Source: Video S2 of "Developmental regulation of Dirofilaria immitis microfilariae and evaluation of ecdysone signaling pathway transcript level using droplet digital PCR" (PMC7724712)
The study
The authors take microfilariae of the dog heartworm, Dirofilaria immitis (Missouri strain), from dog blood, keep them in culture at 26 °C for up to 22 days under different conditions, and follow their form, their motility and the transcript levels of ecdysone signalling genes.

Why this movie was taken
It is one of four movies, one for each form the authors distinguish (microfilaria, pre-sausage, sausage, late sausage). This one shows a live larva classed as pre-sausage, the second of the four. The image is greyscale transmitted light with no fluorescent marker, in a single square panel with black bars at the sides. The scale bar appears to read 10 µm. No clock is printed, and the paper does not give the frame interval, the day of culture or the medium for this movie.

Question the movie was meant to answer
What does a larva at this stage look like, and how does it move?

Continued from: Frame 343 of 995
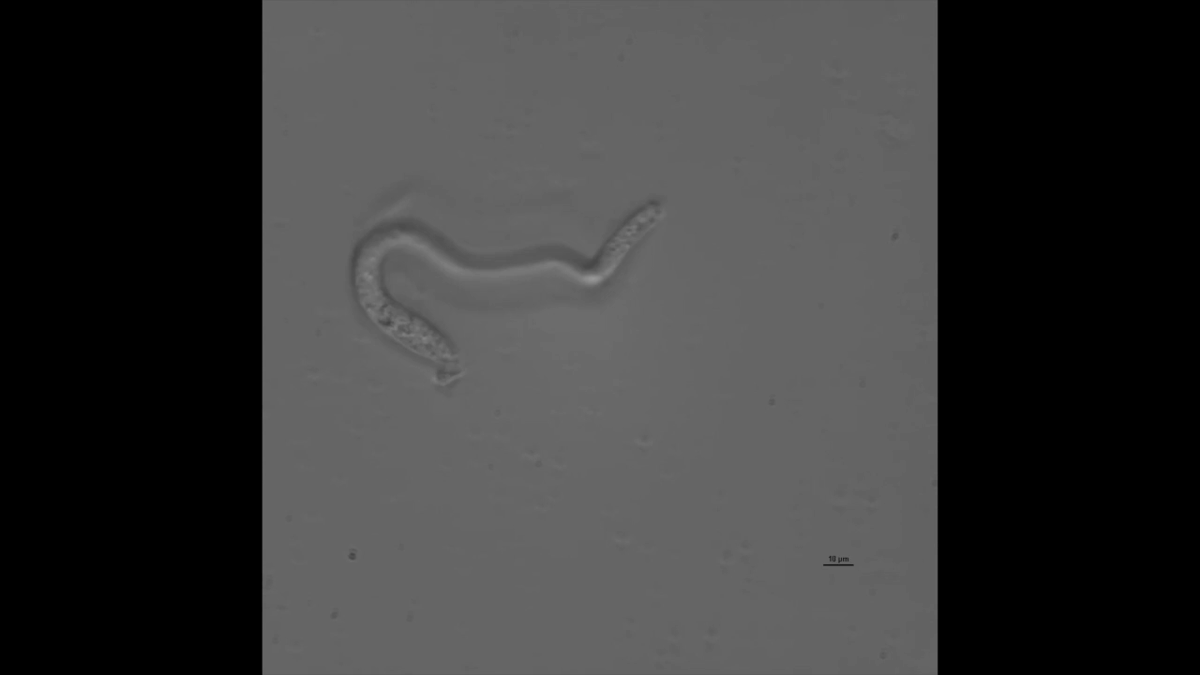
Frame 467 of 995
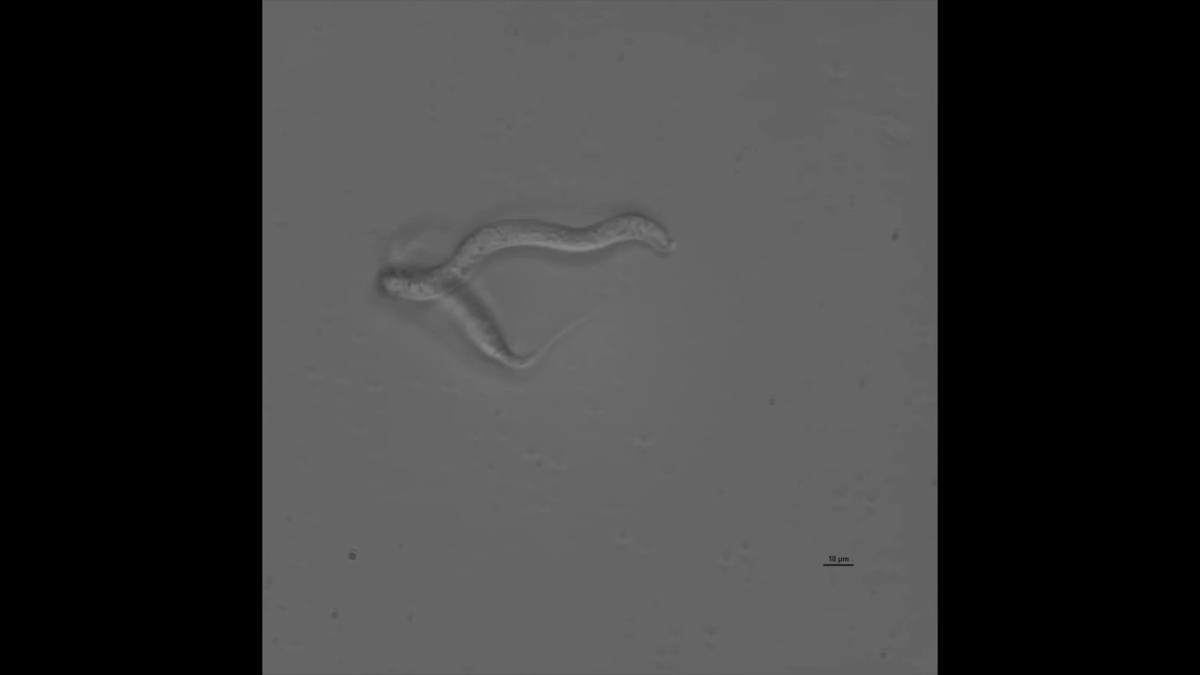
The larva keeps its front bend while its head flicks and its rear limb swings widely, then abruptly reshapes its whole trunk. The front bend first slips a little farther tailward, to about 39 µm behind the tip, then settles near 35 µm and holds. Behind it the rear limb swings to and fro by about 25–40 µm, so muscle there probably keeps alternating while the front maintains steady tension. From well before the end, a small opposing curl at the head forms, opens and forms again, peaking about 8 µm behind the tip, so the head is also worked separately.

Finally the front bend flattens, the head curl settles about 13 µm behind the tip, and the rear folds out of plane into a loop crossing the trunk. Shallow alternating bends now follow the head, although the switch is too fast here to show a wave travelling.

With the midbody level it is about 8 µm thick, confirming that its thinness was a focus effect; the trunk again measures about 170–175 µm. The tail thread, about 30 µm, ends swept forward. The tip shifts about 14 µm, so any head anchorage is loose.

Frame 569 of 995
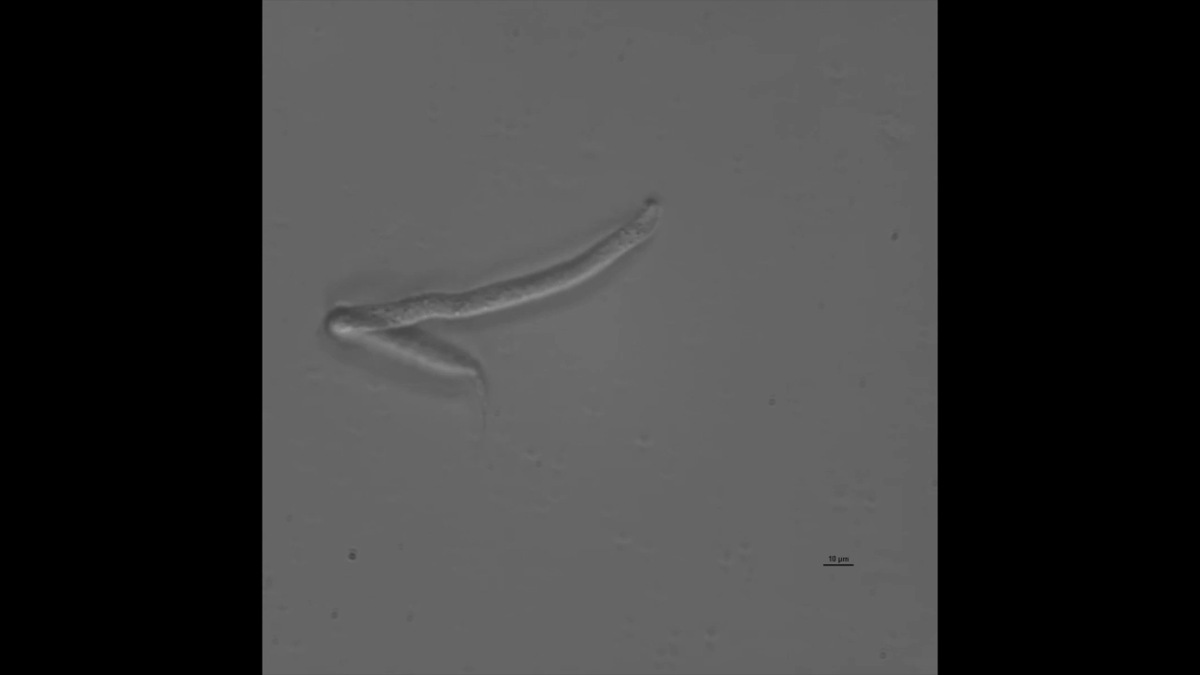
The larva straightens, then swings its head from side to side and flips its rear limb across the trunk, bending vigorously with little gain in position. The shallow waves of the last note do not persist: the front two-thirds becomes almost straight apart from the hooked tip and briefly holds, so muscle on the two sides there is probably near balance. The head then bends one way, hooks back and bends again, consistent with alternating contraction of opposing muscle. The tip sweeps more than 10 µm, so any head anchorage is weak.

As bending resumes, the new front bend first peaks about 55 µm behind the tip and then nearer 40 µm, and the opposite bend behind it moves up from about 73 to 54 µm. When the front bend re-forms later, it shifts only from about 48 to 42 µm before flattening. Activity therefore again appears to start in midbody and move headward, although the focus change around the trunk could exaggerate these shifts. The rear limb blurs on one side, then returns sharply folded on the other. This hairpin still lies about 50–55 µm ahead of the tail base, as before, suggesting a preferred bending site whose direction can reverse. The thread-like tail trails from it.

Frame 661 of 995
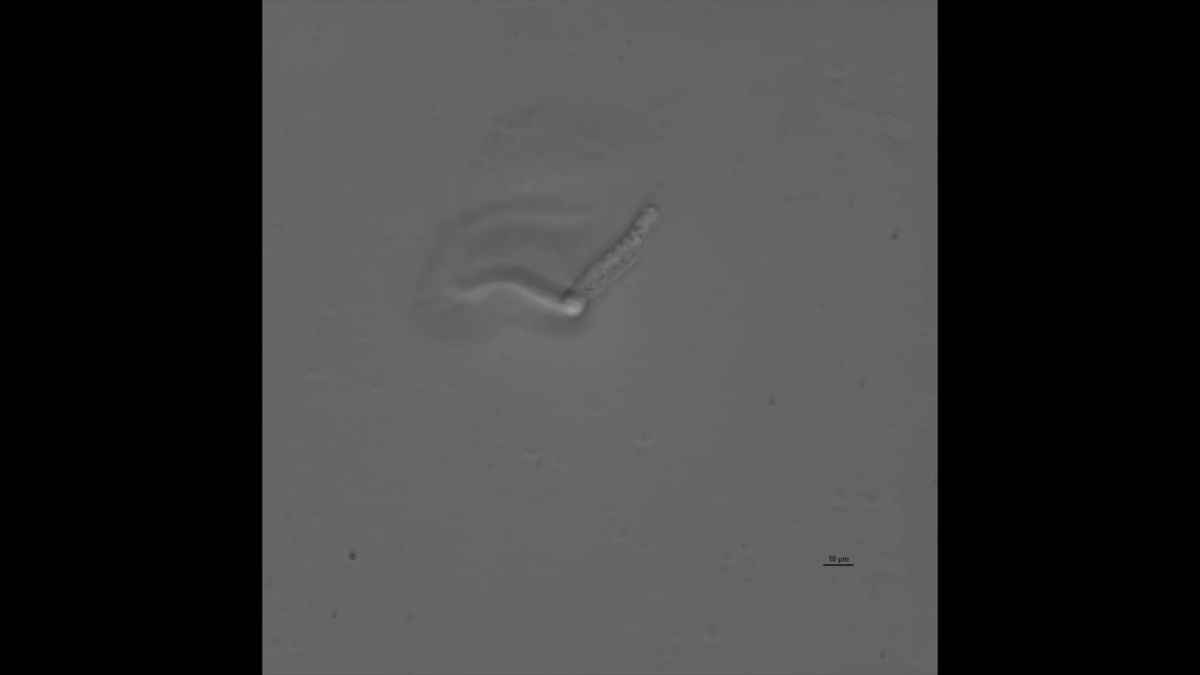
The larva sends two bends toward its head in turn, the clearest travelling waves so far. After its head third swings abruptly to one side, the elbow holds about 50 µm behind the tip, then moves forward to about 22 µm and fades as the front straightens, keeping the same side concave. A slight bend remains at the tip, while a second bend arises about 64 µm behind it and passes forward through about 55 and 43 µm, sharpening into a fold near 40 µm. Muscle on that side has probably contracted in sequence from midbody to head while the muscle behind it relaxed. In free-living nematodes such waves drive backing up, but here the tip ends only about 2 µm from its start, so no retreat results. Since bends may run either way, wave direction does not identify the head, which rests on the thread-like tail seen earlier at the other end.

The rear limb flips across the trunk early, opens into a round curl, then blurs, again at its preferred bending site. As the final fold sharpens, everything behind it leaves focus, so the trunk is probably tilting out of plane there, which could shorten the apparent distance for this second bend.

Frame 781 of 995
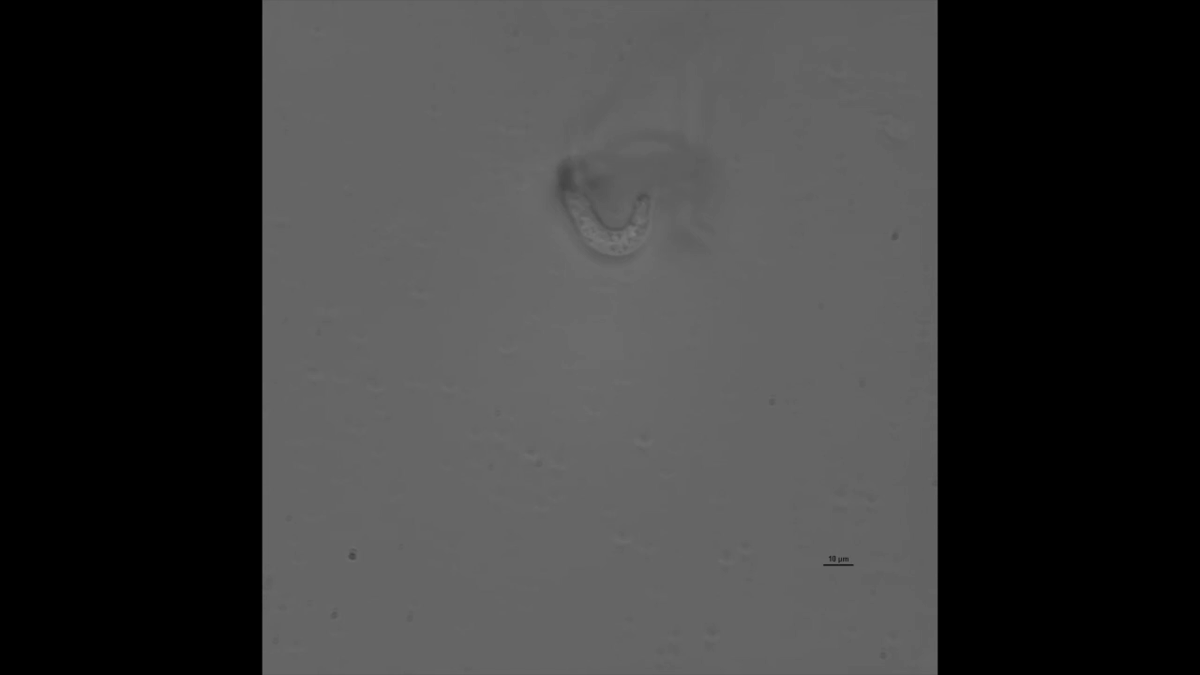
The larva holds a steep elbow behind its head, then rolls it into a flat U, probably by keeping muscle shortened on one side throughout. The elbow stays about 32–34 µm behind the tip for much of the interval, then appears nearer, at roughly 29 and 21 µm, with the same side concave. This could be the second headward bend completing its passage, but it is weaker evidence than the earlier shifts: the trunk plunges out of focus at the elbow, so tilting alone could foreshorten the head.

Meanwhile the rear limb sweeps outward, briefly showing the tail thread, then swings back, so muscle behind the elbow keeps working while the front bend is held. In the last step the front 45 µm or so comes level, revealing a rounded bend about 20–25 µm behind the tip and coarse granules, while the blurred rear crosses beyond the head. The tip ends only about 5 µm away, again consistent with loose anchorage. Rolling about the long axis would explain why this larva's bends so often leave one plane.

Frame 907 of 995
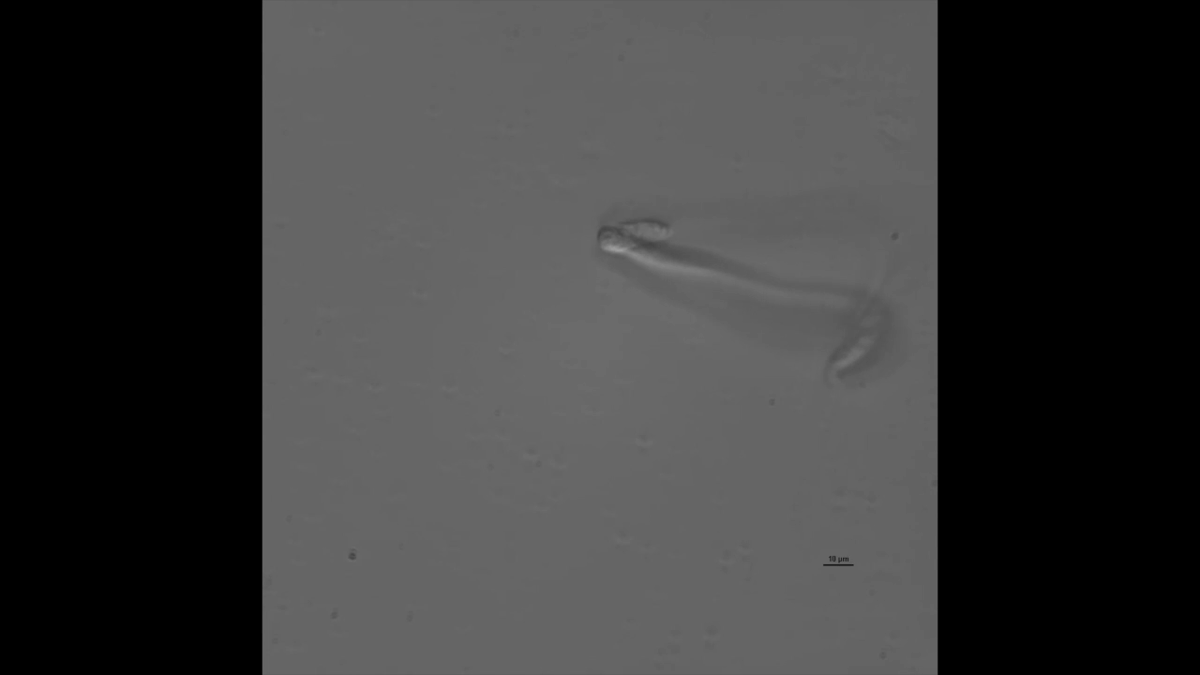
The larva doubles its head sharply back on itself, then reaches its trunk out behind that fold. Its U first tightens to a V, then abruptly becomes a hairpin, which stays about 24–30 µm behind the tip. The head limb first lies to one side of the returning trunk and later to the other. Midway, the trunk seems to leave the fold steeply out of plane, so the body probably rolled about the head's long axis rather than unbending and rebending; this supports the rolling suggested earlier. Muscle on the fold's inner side probably stays shortened throughout, and no bend travels here.

Late on, the rear emerges from blur and the midbody straightens to nearly 100 µm, carrying the hooked rear about 25 µm farther out while the head barely moves. Muscle tension there has probably balanced, helped by cuticle recoil, so front and rear again act independently. The tip ends about 13 µm away: extension, not travel.

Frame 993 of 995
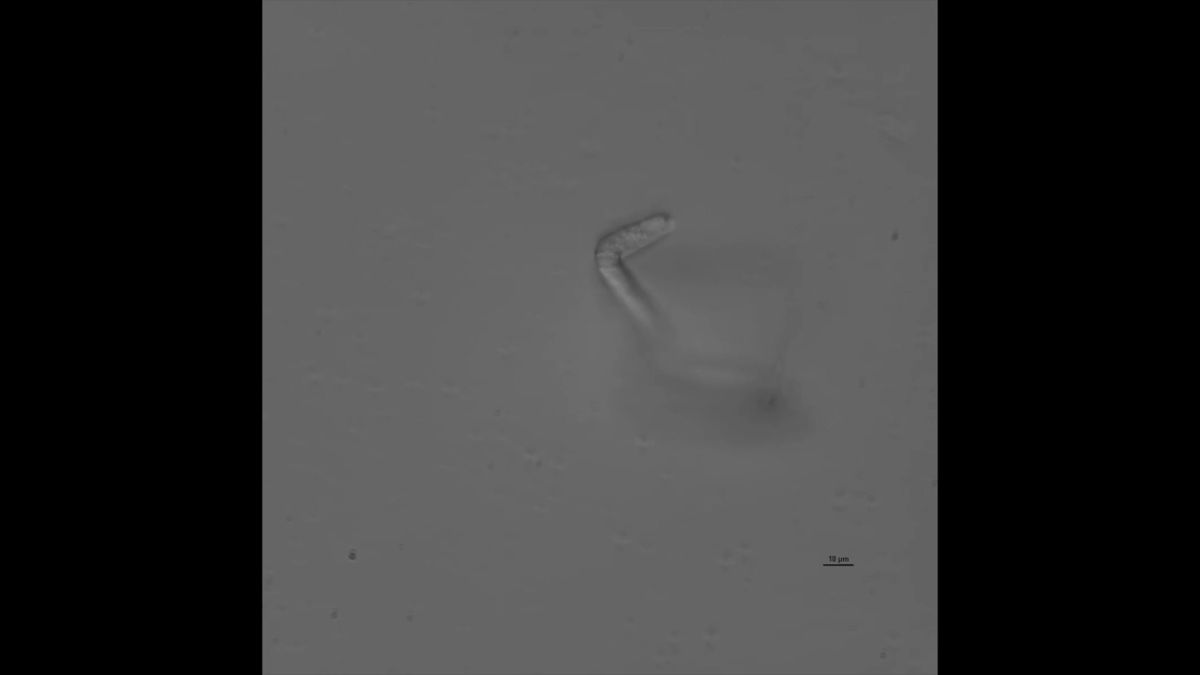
The larva works its front elbow open and shut like a hinge while its rear keeps swinging. The hairpin loosens a little, closes, opens to roughly 80°, narrows to about 45° and opens again. The elbow stays about 23–28 µm behind the tip, so no wave travels from it. Muscle on its inner side probably tightens and yields rhythmically, although the trunk leaves focus so steeply that rolling may contribute. This qualifies the last note's steadily shortened muscle. Fine cross-lines at the opened elbow may be cuticle creases.

The extended midbody refolds abruptly, the rear sweeps out, then folds back. A dark blur with a sharp tail thread about 28 µm long attached suggests that the rear trunk stands nearly end-on. The tip ends only about 3 µm away, again favouring loose anchorage. To the last, this pre-sausage larva combines a shortened trunk and persistent tail with vigorous bending that gains no distance. Early thickening has not stopped it moving, but whether it bends less strongly than a slender microfilaria cannot be judged from this animal alone.

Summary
The larva is a pressurised tube in which muscle on one side probably shortens against fluid and elastic cuticle, so it bends rather than shortens. Times are frame numbers, because the frame interval is unknown. The larva rested briefly (frames 1–9 and a little beyond), then coiled by frame 49 as one bend passed from head toward tail, and uncoiled by frame 55 to show a thread-like tail. By frame 113 a new bend had arisen in the midbody while the front hook faded. From about frame 107 bends mostly shifted toward the head: while the trunk reversed (frames 119–167), as the front bend slid to about 25 µm behind the tip (frames 167–191), and twice between frames 601 and 661. Around frames 293–349 the front hook slipped the other way, tailward, so bends do not follow a single direction. The rear limb repeatedly folded, opened and flipped. From about frame 661 the front stayed strongly bent, then its elbow opened and closed up to frame 993, while the trunk probably rolled out of plane. The head usually shifted less than 15 µm between notes, so bending produced almost no travel. Trunk shape did not visibly develop during the movie.

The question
The movie answers the question partly. This pre-sausage larva has a trunk of about 170–175 µm, about 10 µm thick toward the rear, packed with granules, with a blunt, clearer head and an abrupt tail thread of about 25–30 µm; frames 227, 257 and 441 show this best. A blood microfilaria averages about 302 by 6 µm when fixed (PMC3598535), so this larva is clearly shorter and stouter. It moves by vigorous, three-dimensional coiling, folding and head-swinging with pauses, without net progress (compare frames 1, 67, 569 and 993). Speed and bending frequency cannot be measured without a frame interval. One larva, with no other stage in the movie, cannot show what is typical or whether motility has declined. In the authors' companion movies the microfilaria also bends vigorously and the late sausage hardly moves, but these are single fields filmed separately. Granules cannot be identified as nuclei without a stain.

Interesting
First, the head stays nearly in place while the trunk sweeps around it. It may adhere lightly to glass through its surface or secretions, or the fluid may simply give little thrust. The companion microfilaria also keeps one end nearly fixed, and microfilariae in dog blood are recorded as showing either progressive or non-progressive undulating movement (PMC11005679), so travelling nowhere need not be special to this stage. I am moderately confident in the pivoting but not in its cause. Comparing coated and uncoated glass, and adding tracer beads, would test this.

Second, the rear repeatedly folds about 50–60 µm ahead of the tail base, in either direction. This could mark a flexible zone where thickening or muscle arrangement changes. Confidence is moderate for the site and low for its cause. Tracking curvature in many larvae, then staining actin and nuclei, would test it.

Third, bends in the front half move toward the head more often than toward the tail, and front and rear often move separately. In C. elegans the forward-crawling wave runs from head to tail (PMC6173582), so this larva may be using a backing-up pattern that gains no ground, or local motor circuits may drive different body regions. Tilting and rolling could mimic part of these shifts. Confidence is moderate for the headward shifts and low for their cause. Fast three-dimensional imaging with muscle calcium signals, if a dye can be loaded, would test it.

